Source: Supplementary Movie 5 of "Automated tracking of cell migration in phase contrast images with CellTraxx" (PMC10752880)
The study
The authors present CellTraxx, a program that finds unlabelled cells in time-lapse images from their darker grey levels, links them from image to image and calculates migration measures such as velocity. They test it on several cell lines and assays.

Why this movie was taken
Most of their videos come from one microscope (Incucyte S3), so they also ran the program on a public series from elsewhere: mouse muscle stem cells in hydrogel microwells (Cell Tracking Challenge, dataset BF-C2DL-MuSC 01, images t1275 to t1375). The cells are unlabelled and no treatment is described. Single panel, with flat-field correction applied. The colours are software overlays, not stains: each coloured dot marks a cell position in a valid track (at least 5 images long), and the line behind it is the path recorded so far. Cells without a dot are not in a valid track at that moment. 101 frames, analysed as 5 min apart. Scale bar 100 µm.

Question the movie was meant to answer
How do the program's dots and tracks compare with the cells' actual positions and movements in images from another microscope?

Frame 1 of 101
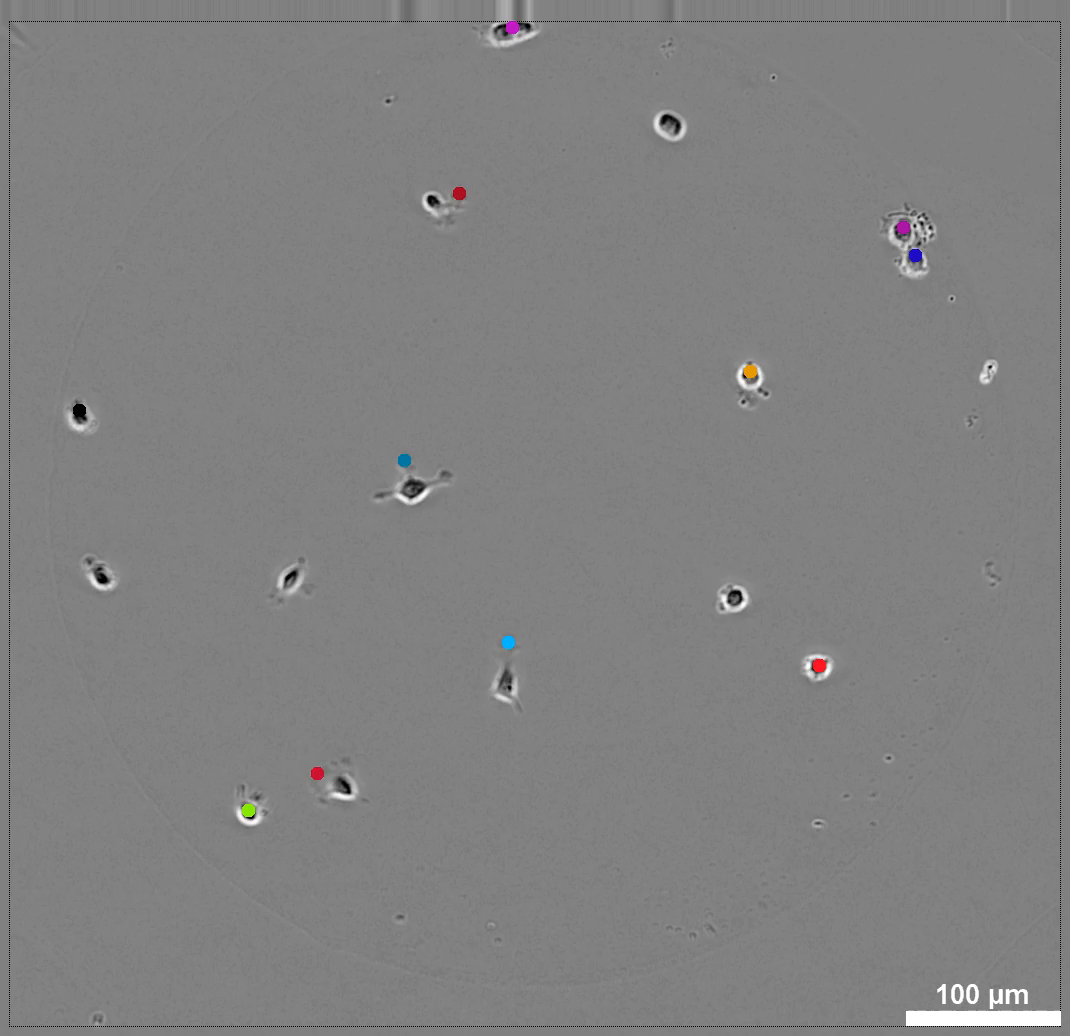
These are mouse muscle stem cells, the normally quiescent cells that repair muscle fibres, here living as scattered individuals on the floor of a hydrogel microwell whose rim is the faint large circle. In culture such cells typically activate, crawl and divide. Crawling relies on actin pushing out protrusions, adhesions gripping the substrate and myosin pulling the body along. Nothing is stained; phase contrast comes from cell thickness and refractive index, so rounded cells have a dark centre and bright halo while thin protrusions nearly vanish.

The roughly fifteen cells are in mixed states. Several are compact and rounded, so probably weakly attached, between crawling episodes or preparing to divide; one frame cannot say which. Others are spread and polarised: one near the well's centre extends a process from each side, and another below it is drawn into a wedge. At the upper right, two touching cells have ragged, granular margins, which could be blebbing, damage or adhering debris.

The test is whether dark-area tracking can follow such changeable shapes. Dots already sit on several rounded cells, but fall about 20 µm beside some spread ones, possibly on thin protrusions or because of linking errors. Other clear cells have no dot, so missing dots do not mean missing cells.

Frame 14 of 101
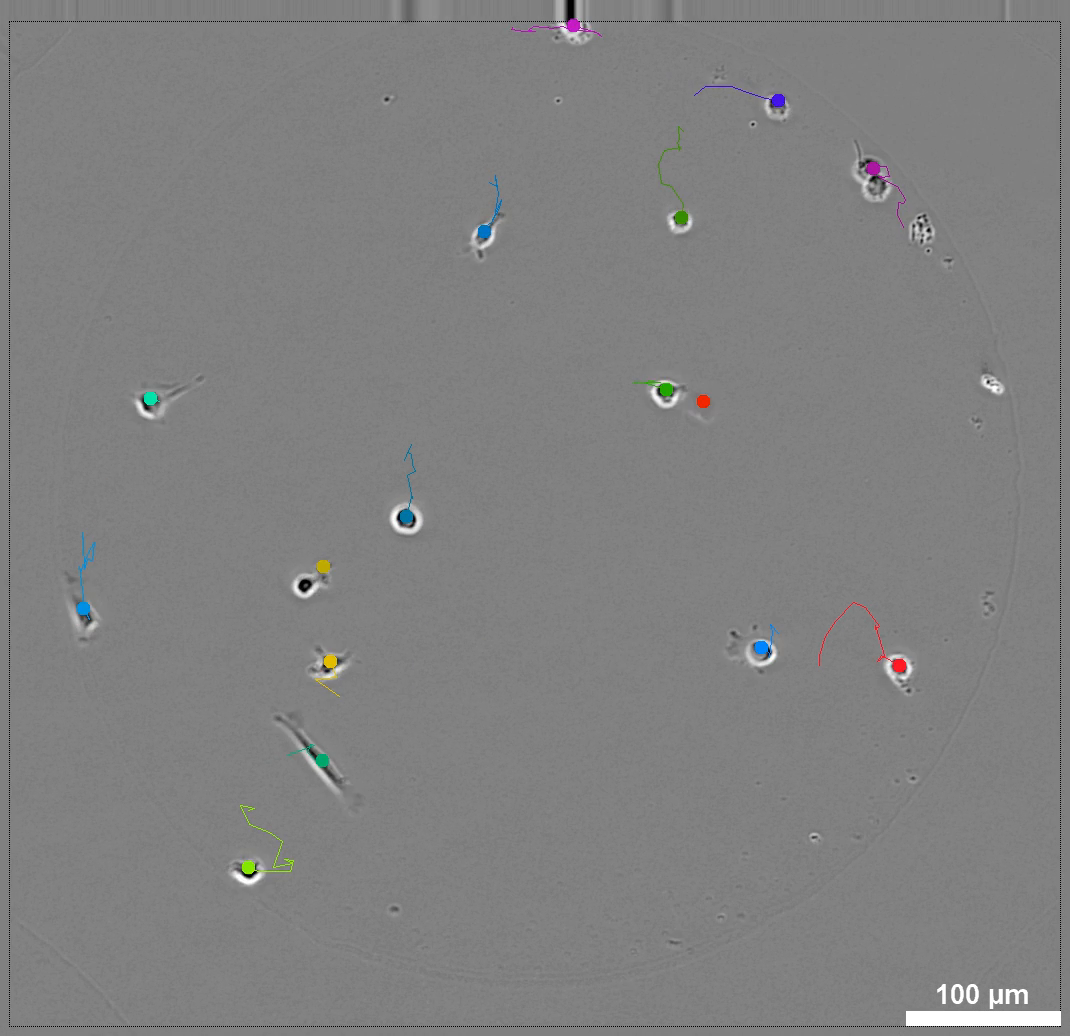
Over about 65 minutes, the clearest event is a division. The large rounded cell near the top lengthens, pinches into two lobes and splits, presumably as an actomyosin ring cuts it at the end of mitosis. Its daughters then crawl about 100 µm apart; one keeps a track and the other starts a new one near the split.

Most other cells repeat a crawling cycle: extend a process, move the body along it, then retract and round up. Right of centre, one cell sends a process sideways and its body follows, leaving a faint tail. The software marks the process, then transfers the cell to that new track, so changing shape breaks one path into two. The former wedge-shaped cell travels over 100 µm across several track identities. The central cell has withdrawn both processes, which could mean a pause or mitotic entry.

The touching pair has left its granular material behind, so much of their raggedness was probably debris, not blebbing. Those two cells now share one dot.

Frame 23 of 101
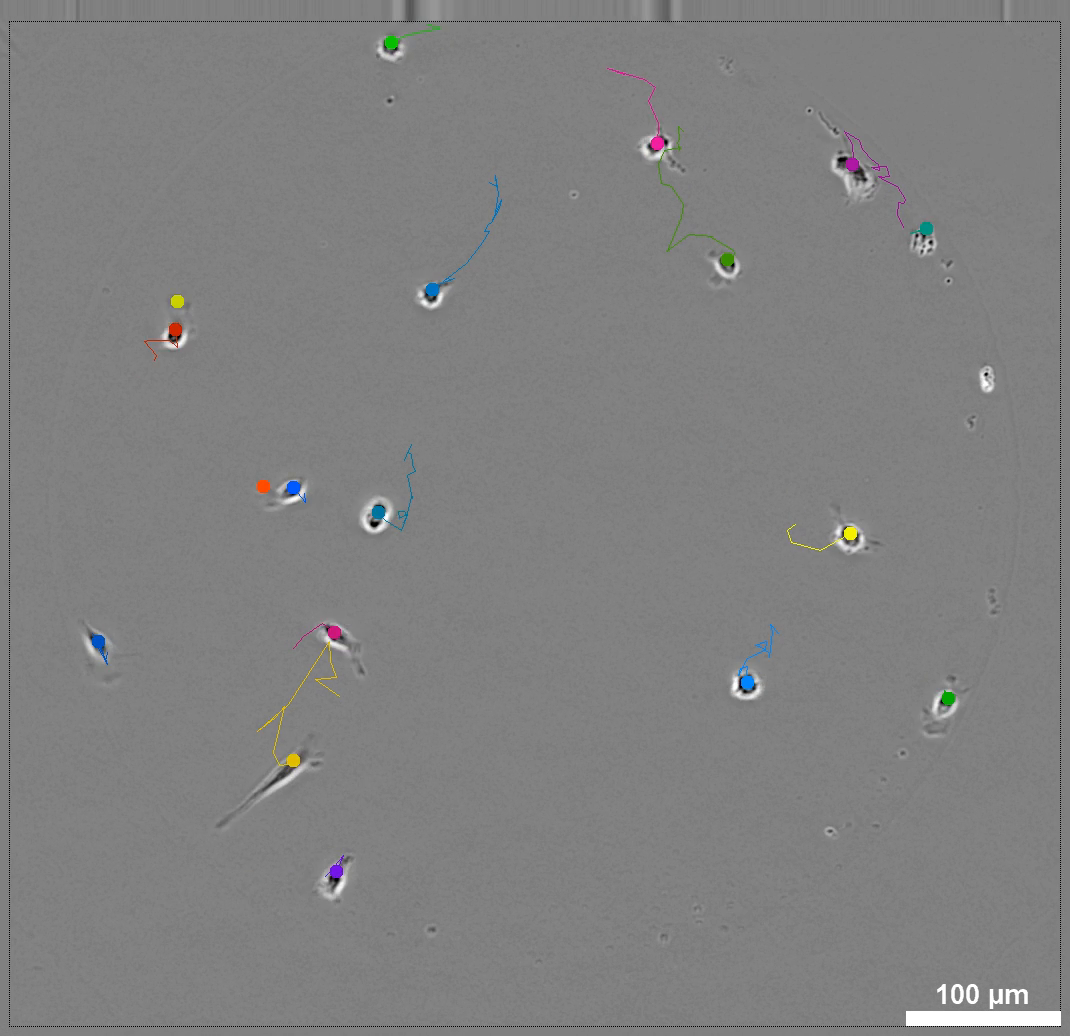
The stem cells are proliferating while they migrate. The central cell, which had rounded into a smooth bright sphere, becomes two-lobed within one 5-min step at about 85 min and, 5 min later, two small, equal, touching bodies. No neighbour is close enough to have joined it, so it has almost certainly divided. The daughters do not spread apart; they stay pressed together and shift as one compact body, probably because they hold each other more firmly than the floor.

Elsewhere cells migrate at very different speeds. The cell right of centre travels about 150 µm, roughly 3 µm/min, alternately pushing out processes and rounding up ahead of a trailing tail, probably by actin protrusion and myosin-driven retraction. The rounded cell below it shifts only about 25 µm. A second cell emerges at the top edge, by entry or division. A daughter of the first division crawls into the touching pair, forming a cluster under one dot.

Tracking errors distort apparent motility. The central daughters share one dot. At lower left, one path probably jumps between neighbours: the upper cell lengthens and takes a new track while its old one passes to the formerly elongated cell. That straight stretch is not migration. Another dot marks the abandoned granular material, so debris can count as a cell.

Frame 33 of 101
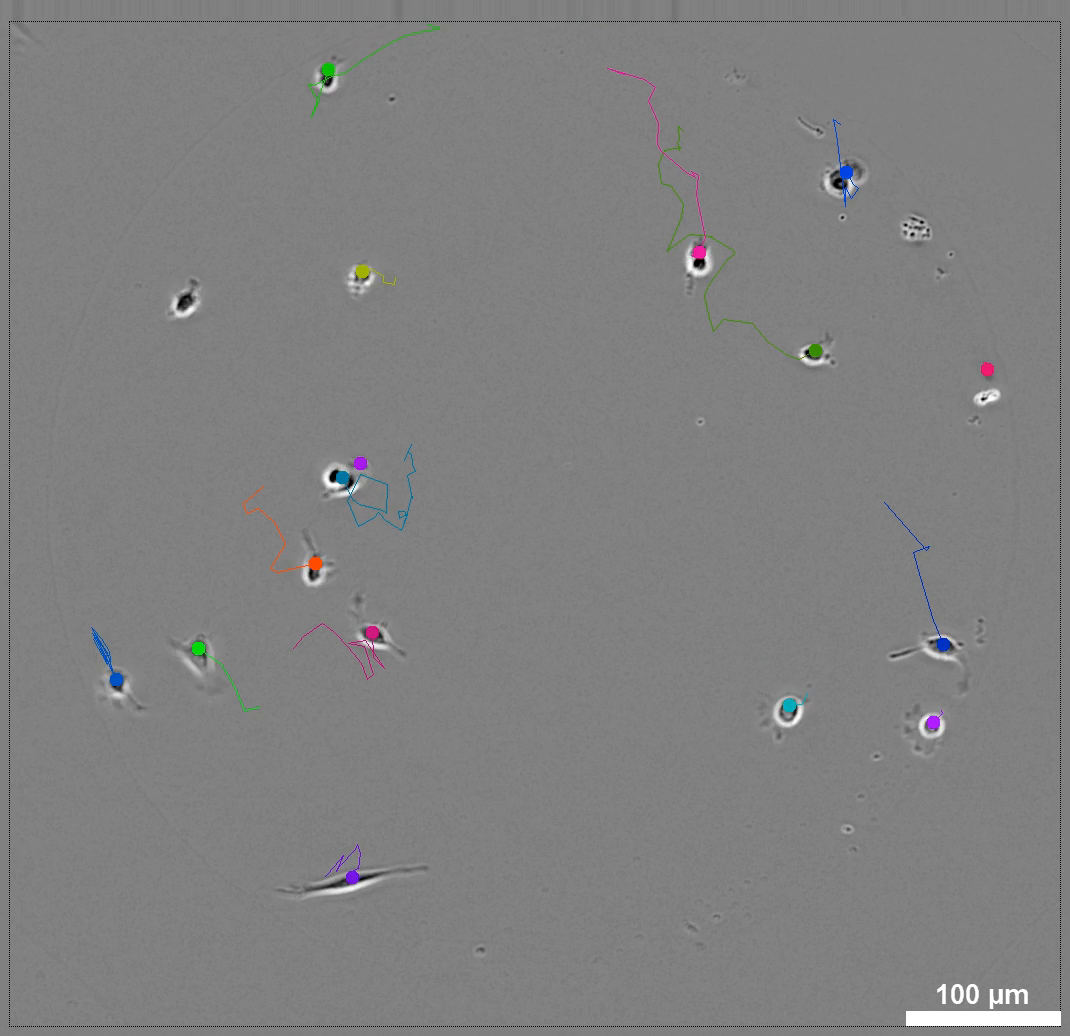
The cells keep alternating between spreading and rounding, and no new division is visible. Near the bottom of the well, one compact cell grows a process from each end until it spans about 100 µm, while its body stays nearly in place. Its two ends are probably pulling against each other. The formerly elongated neighbour does the opposite, shortening and crawling about 95 µm up and left. At the left edge, another cell shuttles along one line, changing shape without travelling far.

The two central daughters stay together and circle as a unit, ending about 35 µm away. They look like two lobes when they lie side by side and one round body when probably stacked, with small processes at their margin, so the pair is moving even though neither daughter has spread.

Shape changes still break up the tracks. The cell right of centre crawls about 90 µm but changes identity, the upper-left cell passes through three and then loses its dot, and the clustered cells' straight segment is probably a jump between bodies. Background remains a false target: the granular patch has lost its dot, but another now sits beside a bright, drifting particle at the right edge.

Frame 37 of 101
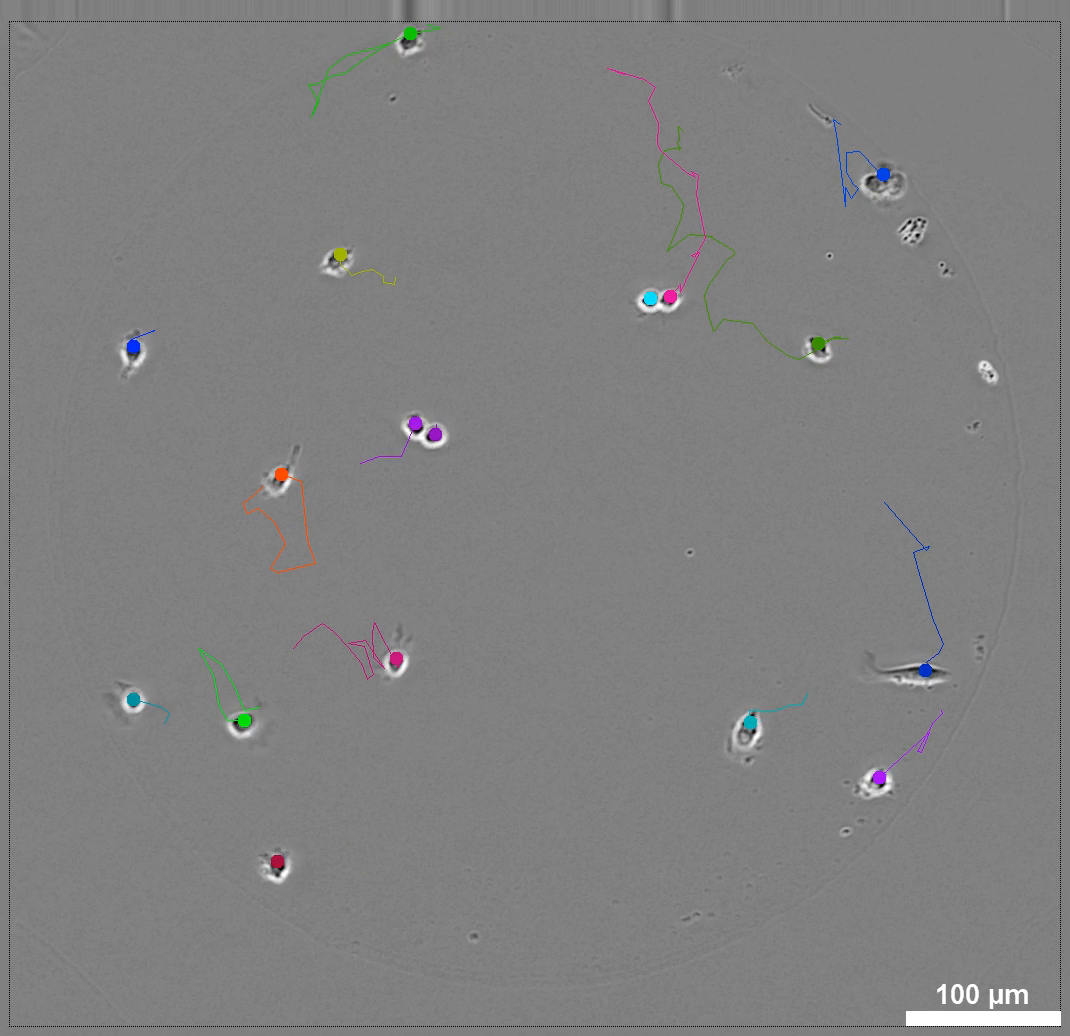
The stem cells are proliferating as well as migrating. The upper-middle cell becomes an equal doublet within a single 5-min step, with no neighbour close enough to have joined it, so it has probably divided. The central daughters, already a pair for over an hour and a half, move about 60 µm and for a moment lie side by side as two compact, clearly distinct bodies with separate dots. Both pairs remain in contact, so final abscission cannot be judged.

The stretched cell near the bottom holds its length for about 10 min, then collapses in one step toward its left end and rounds up. The opposite end's adhesions probably gave way under myosin tension, turning the tug-of-war into movement.

The tracker gives each apparent daughter a dot, but only once the bodies lie far enough apart. It also drops the central pair's long path as the pair moves and renames the collapsed cell, so histories break when shape or position changes most.

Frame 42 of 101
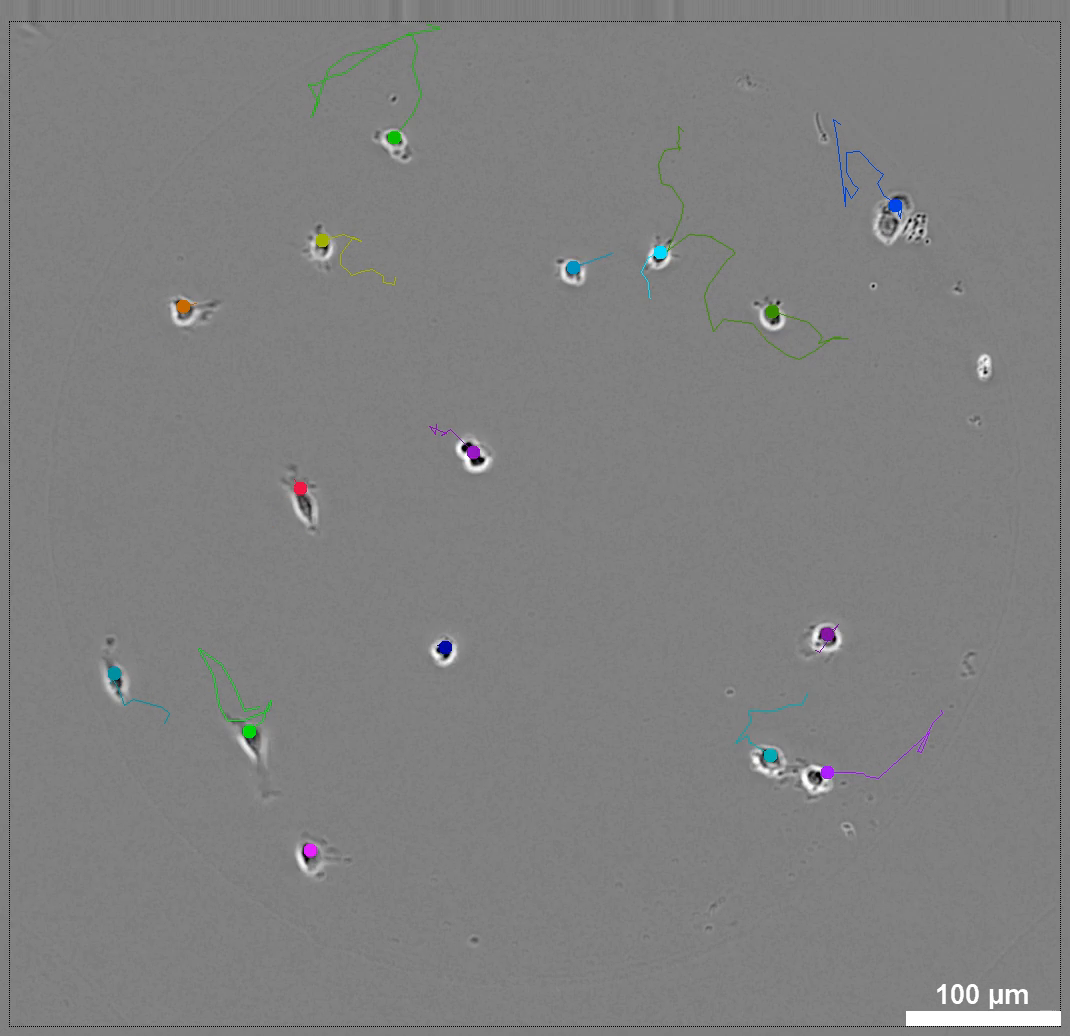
The upper-middle doublet has now separated, supporting division. Its daughters first grow processes and flatten while still joined, then pull in opposite directions until only a narrow waist connects them, and within the next 5 min they sit about 55 µm apart. Renewed adhesion and traction probably drove this; no link is visible now, though a thin bridge could escape phase contrast. The central pair behaves differently: it swivels and drifts about 35 µm but stays in contact, so its abscission remains unresolved.

Elsewhere the cells still move in bursts. The bottom cell stretches into a spindle, then retracts onto its right end, releasing the opposite end from the last collapse. The top cell crawls about 65 µm into the well.

The tracker gives both separated daughters dots but merges the central pair into one. In several crawling cells, a process gets a new dot, which then replaces the cell's old track.

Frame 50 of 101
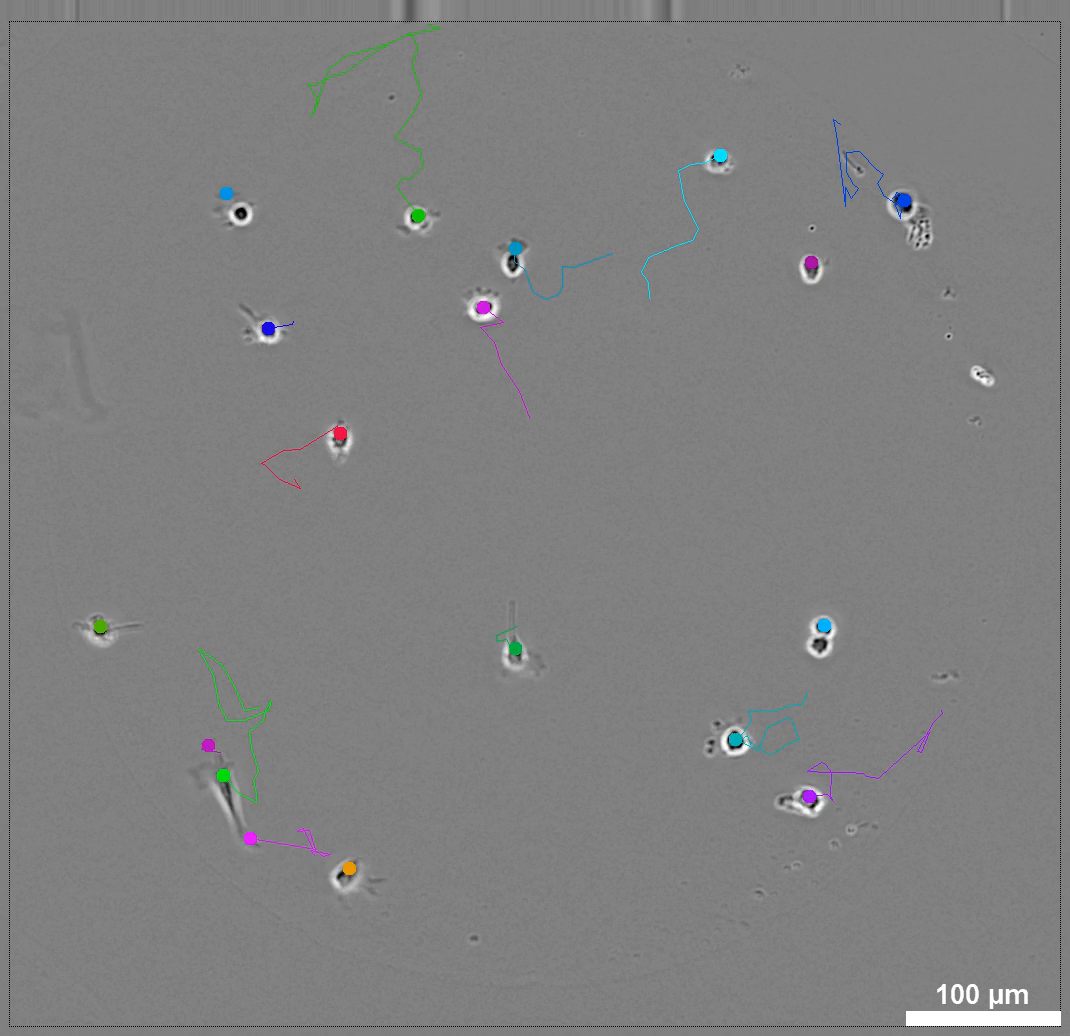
The stem cells continue to proliferate and then disperse. The lower-right cell rounds up into a smooth sphere for about 15 min, then within one 5-min step two equal, touching bodies replace it with no neighbour close enough to have joined, so it has almost certainly divided. The earlier upper-middle daughters are now about 145 µm apart and crawl independently, implying that abscission is complete.

The central sisters travel about 95 µm as a unit, repeatedly changing from two lobes to an oval body with a fringe of small processes. More than two and a half hours after dividing they have not parted. Prolonged adhesion fits best, since they have at times lain side by side as two distinct bodies, but a persistent bridge is also possible.

Left of centre, a cell stretches leftward, then fans processes to the right and retracts that way, probably because traction at the new front overcame the old adhesions.

At lower left, two cells meet end to end and part. The lower cell's track jumps to the tip of its neighbour, while the cell itself gets a new track. The new division also breaks the parent's path, and only one daughter currently has a dot.

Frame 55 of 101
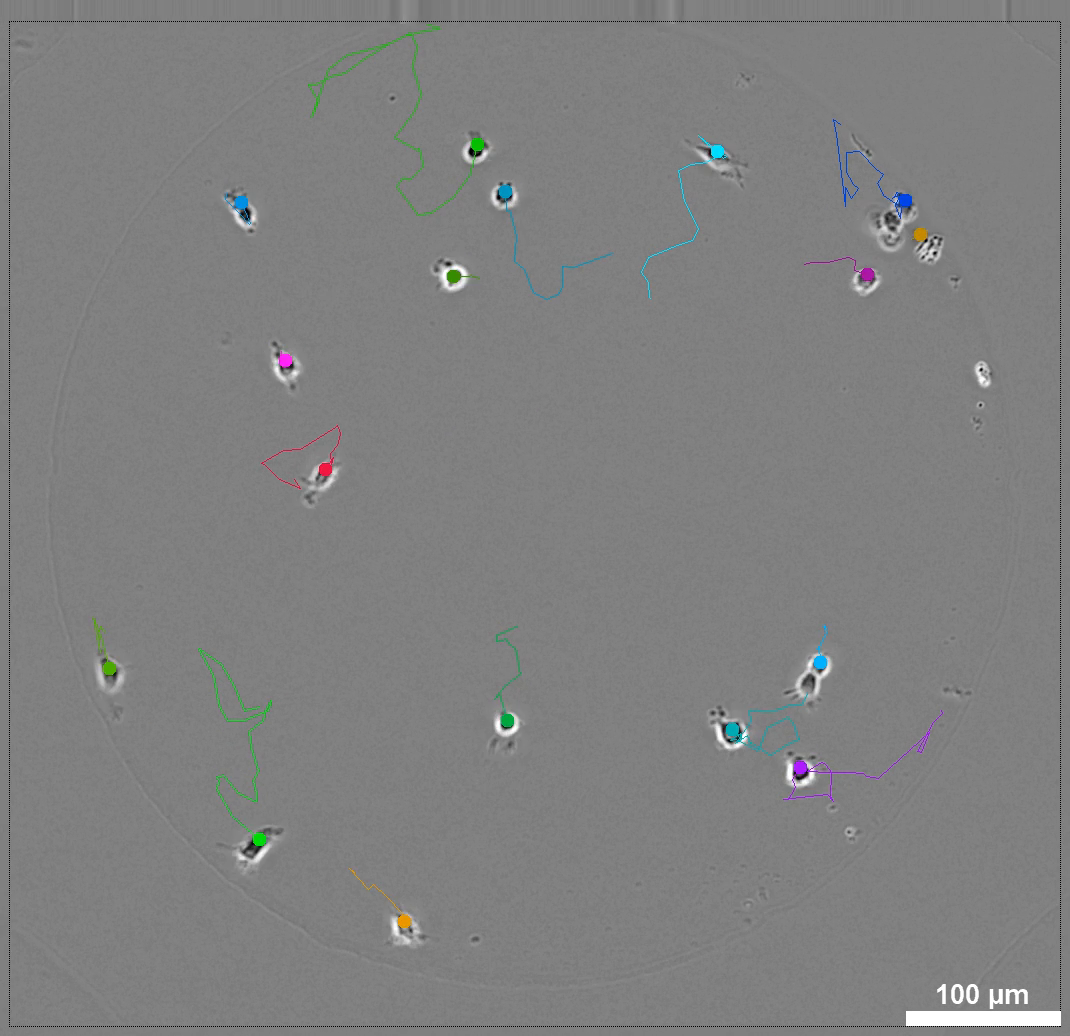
The stem cells are mostly migrating, with no clear new division. At lower left, the stretched cell holds its spindle shape for about 15 min, then over 10 min pulls its body onto its lower end. Its upper adhesions probably failed under myosin tension. The lower-centre cell drops its rear process and crawls about 45 µm, with small processes now ahead of it.

The new lower-right daughters still touch, but the undotted one has put out processes facing away from its sister, as the upper-middle daughters did before pulling apart. The central sisters, undivided from each other about three hours after cytokinesis began, again alternate between lying side by side and looking like one body, with little spreading on the floor.

At the upper right, a second body emerges beside the dotted one, more likely a cell uncovered from the cluster than a new daughter.

The stretched cell loses its two surplus dots as it retracts. The cell left of centre again changes identity when its body follows a process, and the granular debris regains a dot.

